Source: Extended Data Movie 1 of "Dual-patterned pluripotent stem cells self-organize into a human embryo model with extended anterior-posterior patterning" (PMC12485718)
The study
The authors pre-treat two human pluripotent stem cell populations with different signals, one with FGF2 (anterior cue) and one with CHIR99021 then CHIR plus retinoic acid (posterior cues). They combine the two and test how they develop together in 3D culture.

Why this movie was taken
It is part of the live-imaging description of the model, most likely the combined condition rather than either population alone. Red: mScarlet, tagging the FGF2-treated iPS11 cells (the other line also carries a SOX17::tdTomato reporter). Green: SOX2::mCitrine reporter in the CHIR/RA-treated RUES2-GLR cells. Grey: brightfield. Patchy green away from the cells is probably background. By protocol, 2,000 cells of each population aggregate separately and are put together at 3 h; medium is added at 24 h, and Matrigel plus retinoic acid at 48 h. Single panel, one frame every 2 h, clock in hours:minutes from 00:00 to 120:00. Scale bar 100 µm.

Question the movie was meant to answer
How do the two cell populations move, arrange themselves and change shape relative to each other over five days?

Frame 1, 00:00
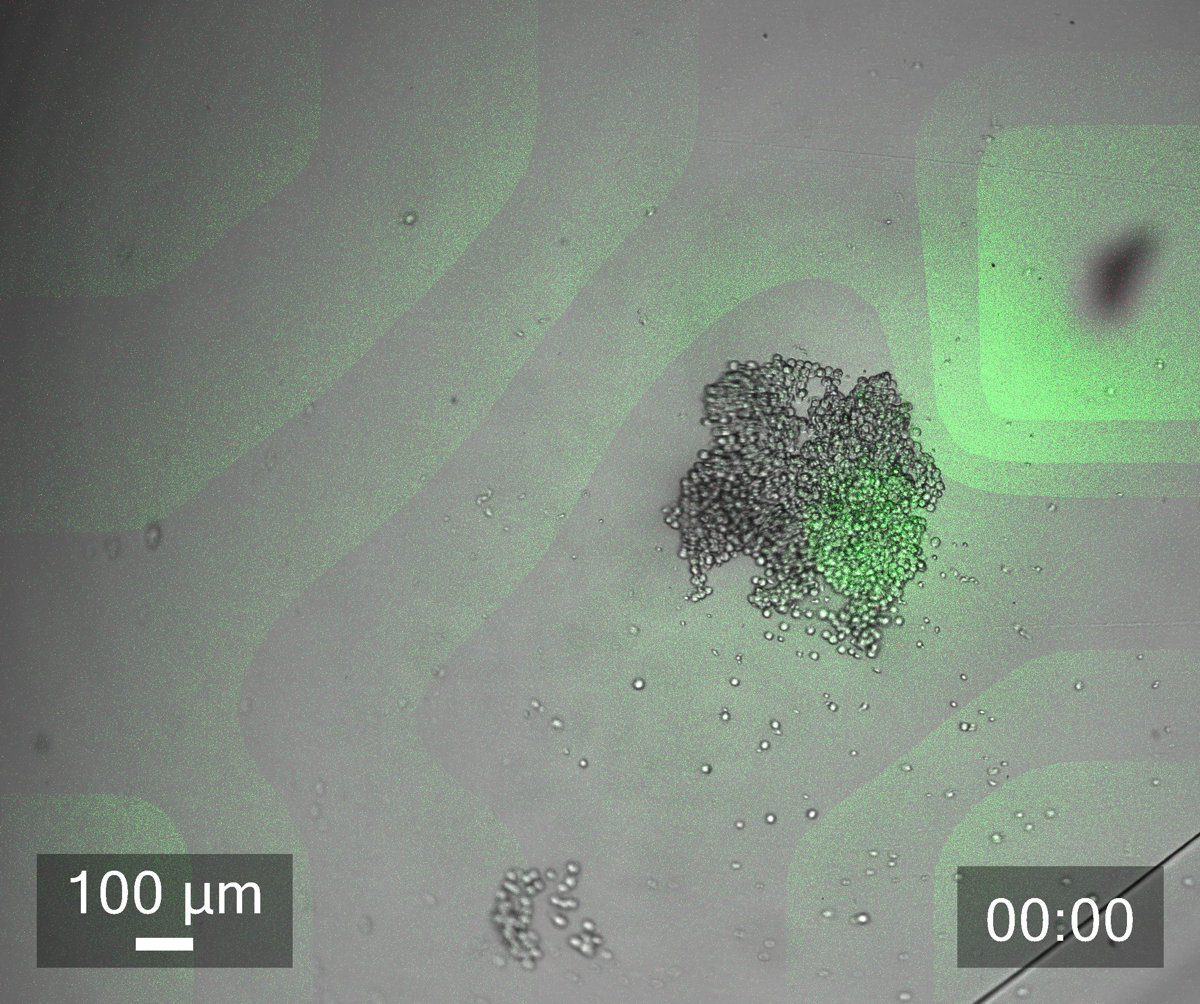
This is a human gastruloid to be assembled from two pluripotent stem cell populations given different positional histories. The FGF2-treated iPS11 cells, tagged with mScarlet, stand in for anterior tissue. The RUES2-GLR cells saw CHIR99021, which activates Wnt signalling, and then retinoic acid, which should bias them toward posterior fates. Their SOX2::mCitrine reports SOX2, a factor shared by pluripotent and neural progenitors, so it marks a cell state as well as an origin. In other stem cell aggregates, cadherins and cortical tension decide how cells cohere and sort [PMC9481465]. The experiment asks whether these two populations mix, sort or build an elongated axis together.

At this point the visible cells are most likely the RUES2 population alone, because by protocol the partners are combined at 3 h and no mScarlet is present. FGF2-treated cells recorded on their own are clearly mScarlet-positive from the first frame, so a tag too dim to see is an unlikely explanation. The cells are not yet a tissue. They lie in a ragged heap roughly 500 µm across, individually round, with gaps between lobes and stragglers outside, so cohesion is still weak. SOX2 reporter shows on one flank only, but the uneven background brightens on that same side, so it does not establish two SOX2 states.

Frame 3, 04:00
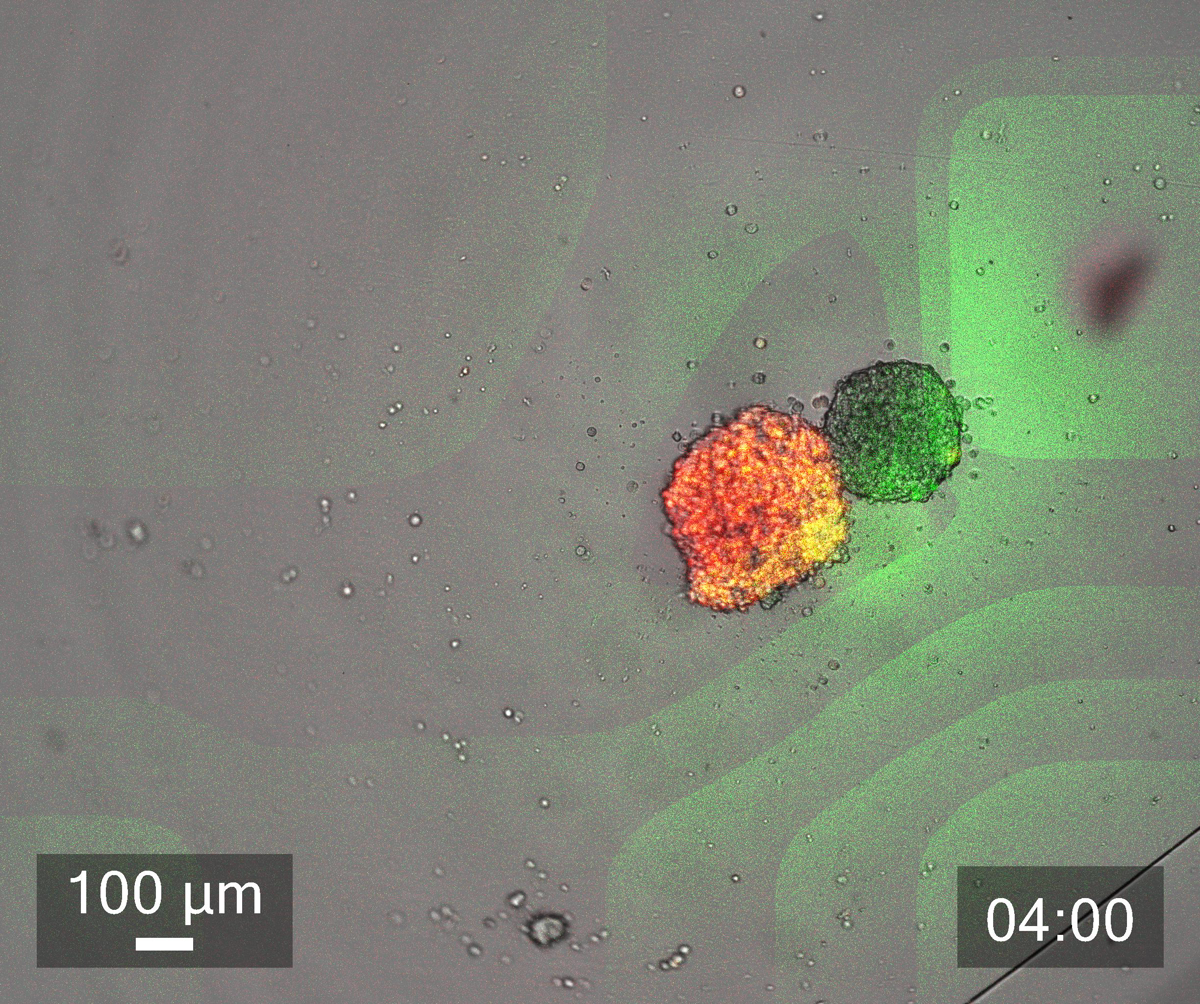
The two populations have now met as separate, already cohesive bodies. The mScarlet-tagged FGF2-treated aggregate appears only between 02:00 and 04:00, matching the protocol's transfer at 3 h, so the opening heap was most likely the CHIR/RA-treated RUES2 population alone.

Those RUES2 cells compacted fast, from a loose heap nearly 500 µm across to a ball of about 270 µm by 02:00, then rounded further to about 240 µm. Compaction this fast probably comes from cadherin contacts and actomyosin tension, since cell division would enlarge the mass rather than shrink it. The FGF2 aggregate is larger, about 320 µm, and less round, perhaps because its cells pack more loosely or because transfer deformed it.

The two touch along a short interface with a sharp cleft, so adhesion has barely begun and no cells have visibly crossed. The overlapping signal on one flank of the FGF2 aggregate is not good evidence of mixing, since uneven mCitrine-channel background covers that area.

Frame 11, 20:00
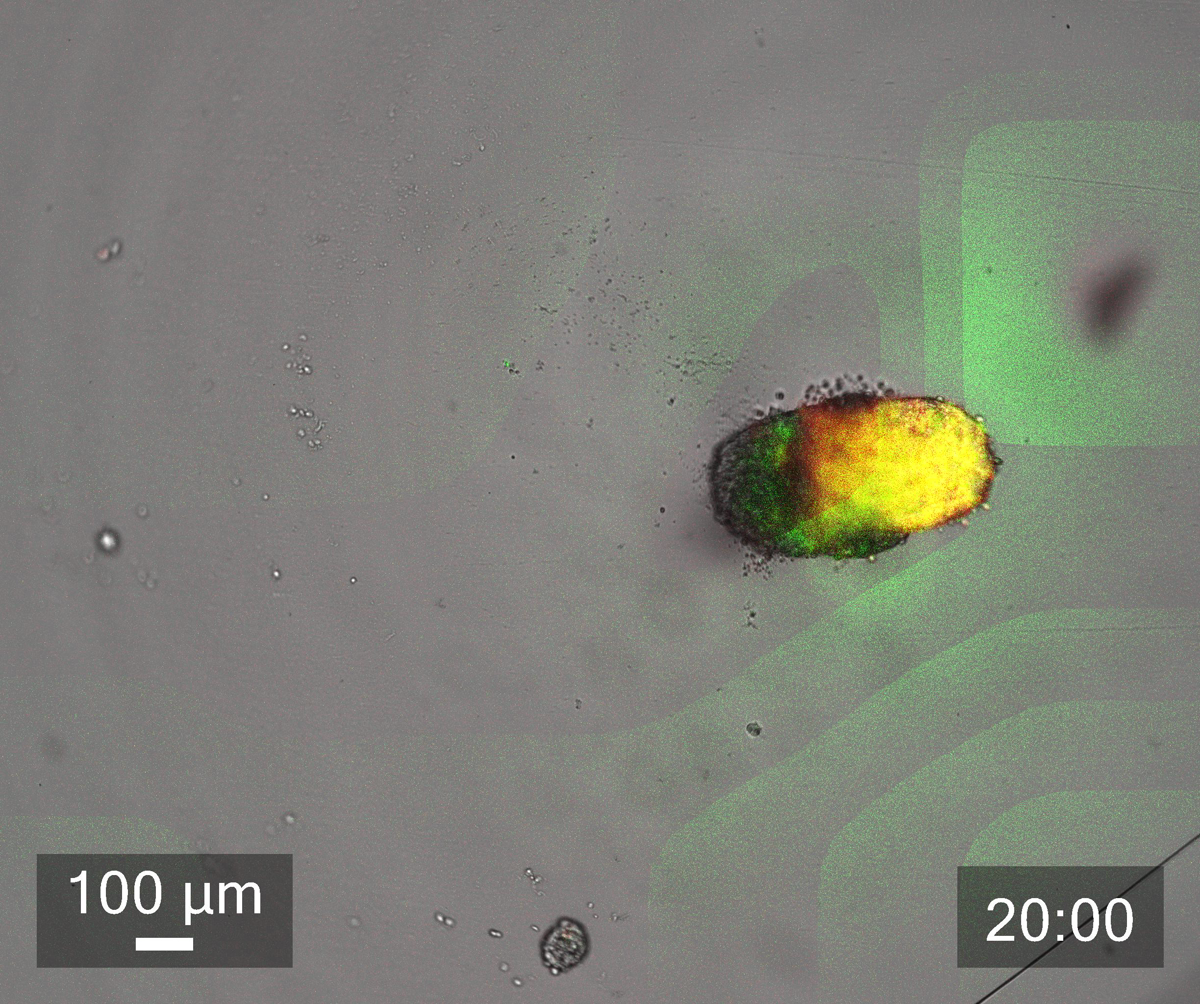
The two aggregates have fused into one body while keeping their populations largely apart. At first both shrank: the mScarlet-positive FGF2 aggregate compacted from about 320 to 260 µm across by 12:00 while the contact widened, the cleft filled in by about 10:00, and by 12:00 to 14:00 a smooth ovoid had formed. This is how cohesive tissues behave like liquid drops, with cadherin adhesion and cortical tension probably shrinking the exposed surface. The halves then turned together, so they are mechanically joined. The ovoid has not rounded up: it went from roughly 440 µm long at 14:00 to 500 µm at 20:00, and the FGF2 domain grew again to about 295 µm across. Growth is a likely cause, though tilt could contribute.

The boundary stays fairly sharp, suggesting little mixing, but RUES2 tissue now lines one flank of the FGF2 domain. That may be early partial engulfment, or an oblique view. SOX2 reporter is patchy and dim at the RUES2 tip.

The mCitrine-channel overlap now fills the FGF2 domain and turns with it, so it comes at least partly from that tissue, perhaps as bleed-through or autofluorescence, since these cells should lack the reporter.

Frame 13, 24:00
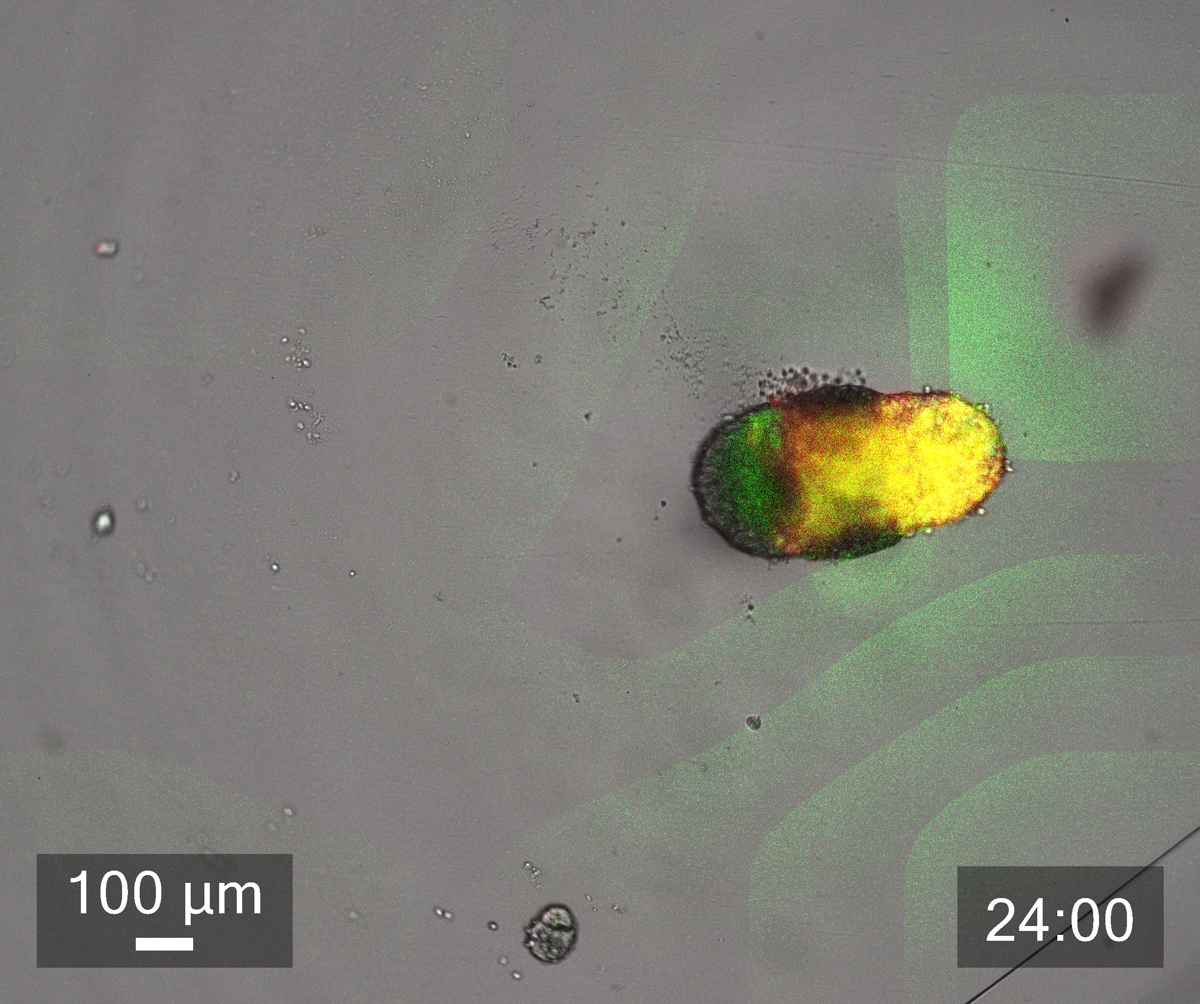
The fused body keeps lengthening instead of relaxing into a sphere, from about 500 to 525 to 540 µm, while its width barely changes. The gain lies mostly in the mScarlet-positive FGF2 domain, as the RUES2 end still extends about 150 µm beyond the boundary. Proliferation could supply much of this, since human pluripotent cells typically divide every 16 to 24 hours, but tissue flow or a slight roll of the body could also contribute. It is too early to call this directed axial extension.

The RUES2 cells now show a more even SOX2 reporter band beside the boundary, with a reporter-poor outer rim. That rim looks smooth and radially striped, perhaps an organising epithelium, although depth and focus also affect its signal.

The SOX2-positive strip along the FGF2 flank has largely faded, weakening the engulfment reading. Dark shoulders remain on both flanks and could be a SOX2-low RUES2 collar or dense unlabelled tissue. Loose cells beside one shoulder are probably shed or dying.

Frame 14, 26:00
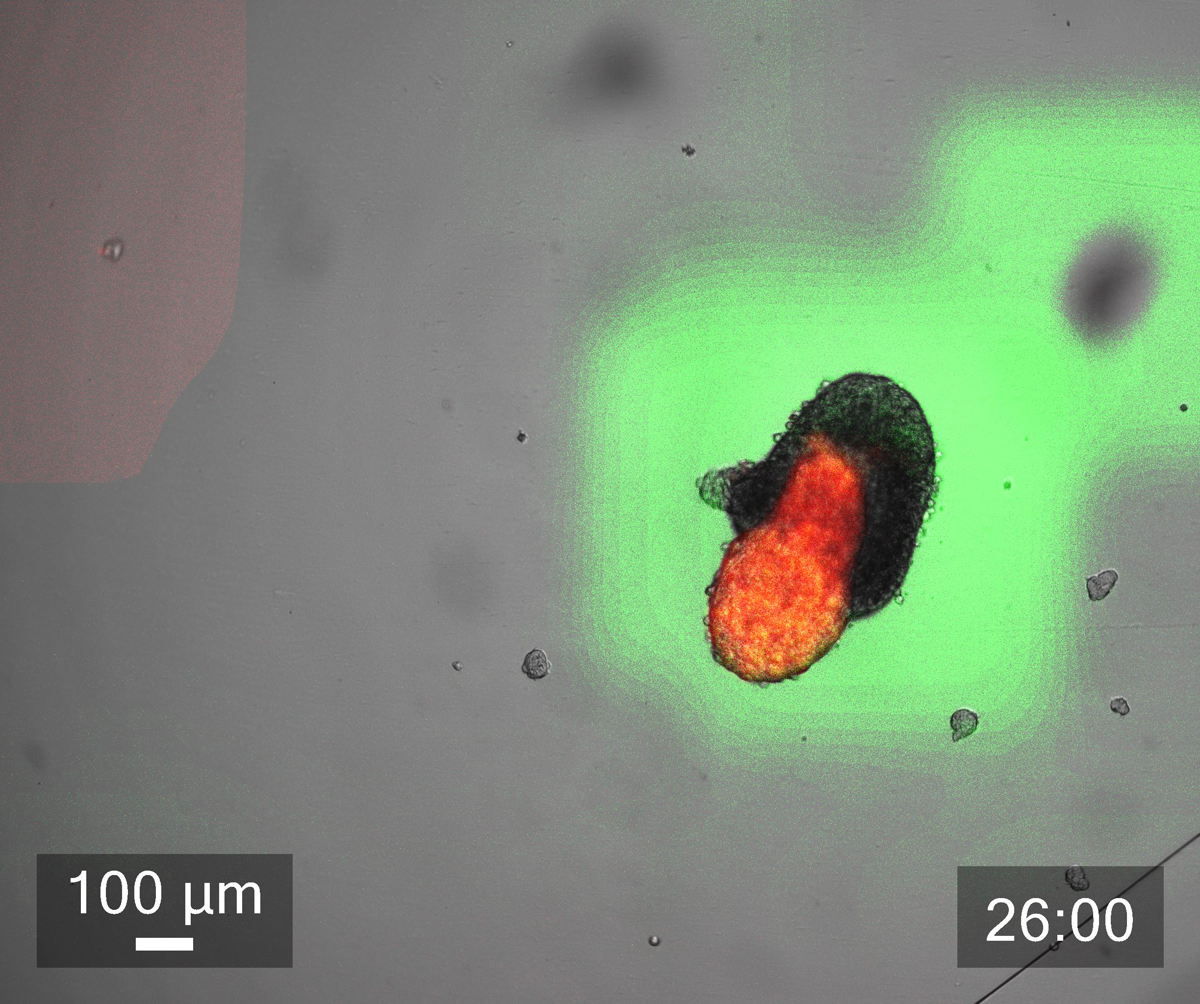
The fused body has turned into a new view, showing that the FGF2 aggregate is partly seated in RUES2 tissue instead of meeting it end to end. A jump this abrupt is probably handling, since medium is added at 24 h and the loose cells around it have been swept away or rearranged, so the new outline should not be read as two hours of morphogenesis.

A narrow mScarlet-positive neck, about 125 µm wide, runs between unlabelled tissue on both sides, while a rounded head about 240 µm across stays free. The unlabelled tissue is continuous with the faintly SOX2-positive tip, so the dark shoulders were probably a RUES2 collar and my earlier doubt about partial engulfment was misplaced. In other aggregates, one tissue spreads over another when differences in adhesion and tension favour it. A side-by-side overlap is still possible.

The dimmer SOX2 signal is not evidence of downregulation, because mCitrine-channel background rose sharply, perhaps from fresh medium or display rescaling.

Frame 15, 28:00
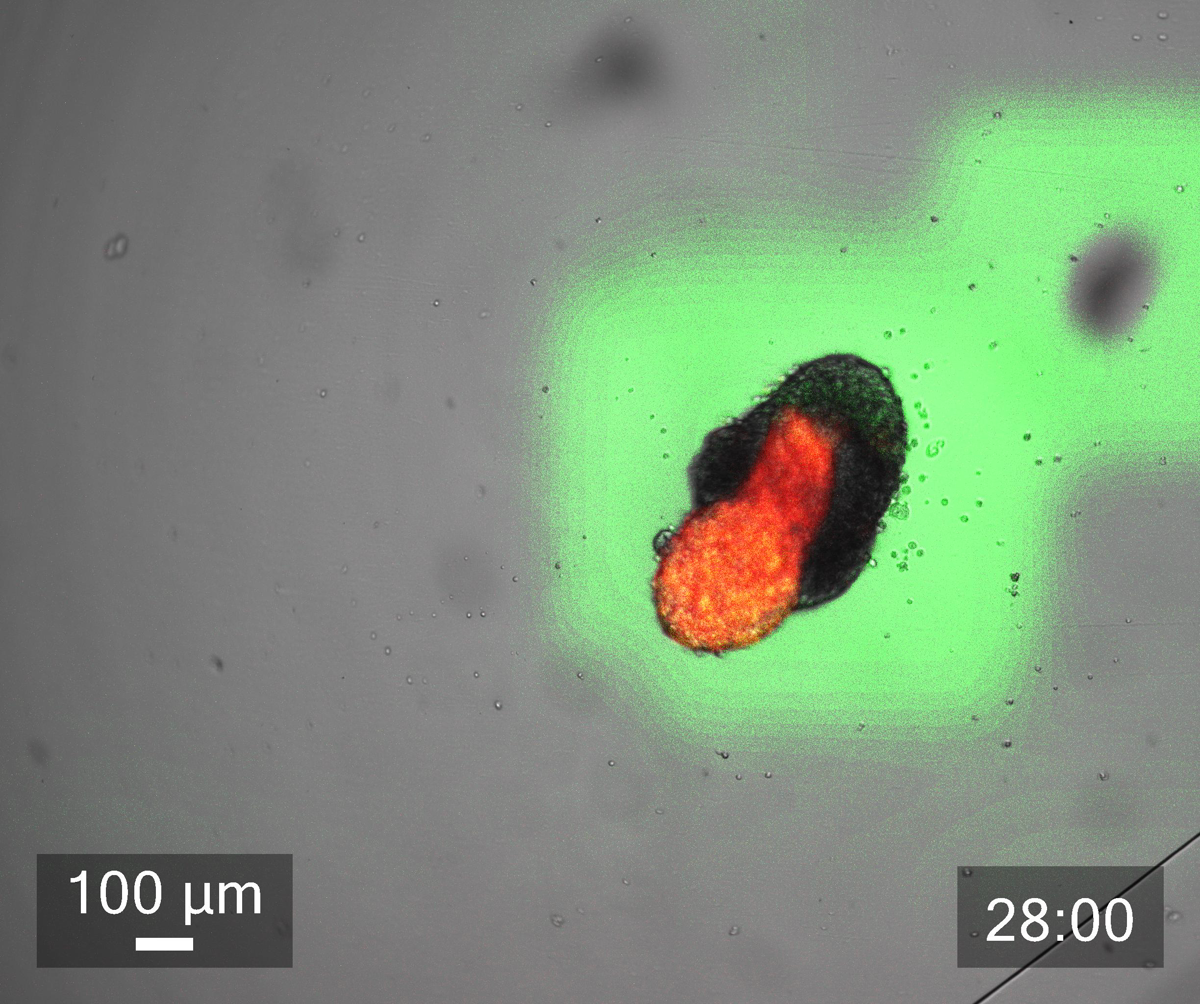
The fused body holds its architecture, so the two populations now behave as one mechanically joined tissue. It shifts and turns slightly, yet the mScarlet-positive FGF2 neck stays between the same two unlabelled flanks and its head stays free. Overall length is about 575 to 590 µm and the projected area grows by about 4%, so any lengthening in these two hours is small, and the changed viewing angle makes it uncertain.

The main change is at the surface. The loose cluster on one flank is gone, leaving a smoother, rounded lobe. It probably detached, since the surrounding clumps have vanished too, although some cells could have been drawn into the lobe. Single cells or fragments now lie scattered, many beside the RUES2 flank. They suggest that poorly attached or dying cells were dislodged, probably by fluid movement, while the cohesive core resisted it.

SOX2 reporter still lies mainly at the RUES2 tip, with no clear sign of new activation.

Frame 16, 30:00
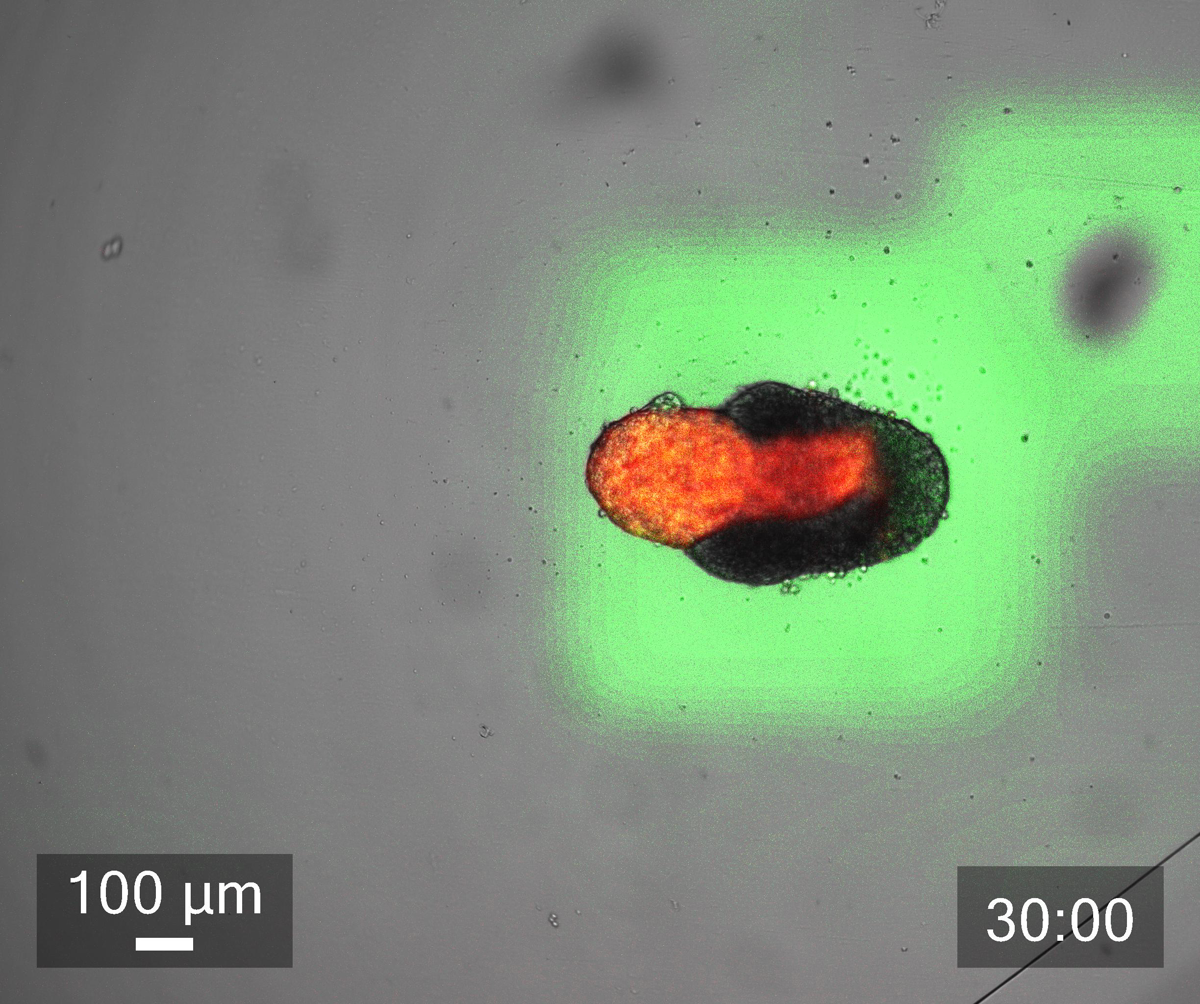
The fused body keeps its two-part organisation while turning by about 60°, and the FGF2 and RUES2 tissues rotate together. Its projected length rises from roughly 590 to 625 µm, with both the mScarlet-positive head and neck looking longer, and its projected area grows by about 8%. Growth or tissue flow could explain this, but part of a 6% gain made during a turn may be reduced tilt.

The RUES2 collar now flanks the neck more evenly on both sides. Signal in the mCitrine channel is weaker in the neck than in the head, as expected if RUES2 tissue partly covers it, which favours embedding over simple side-by-side overlap.

The FGF2 neck ends bluntly against the SOX2-positive tip, with little visible mixing. A few faint red-channel specks at the tip's edge could be stray FGF2 cells or SOX17::tdTomato-expressing RUES2 cells; the two reporters cannot be separated here.

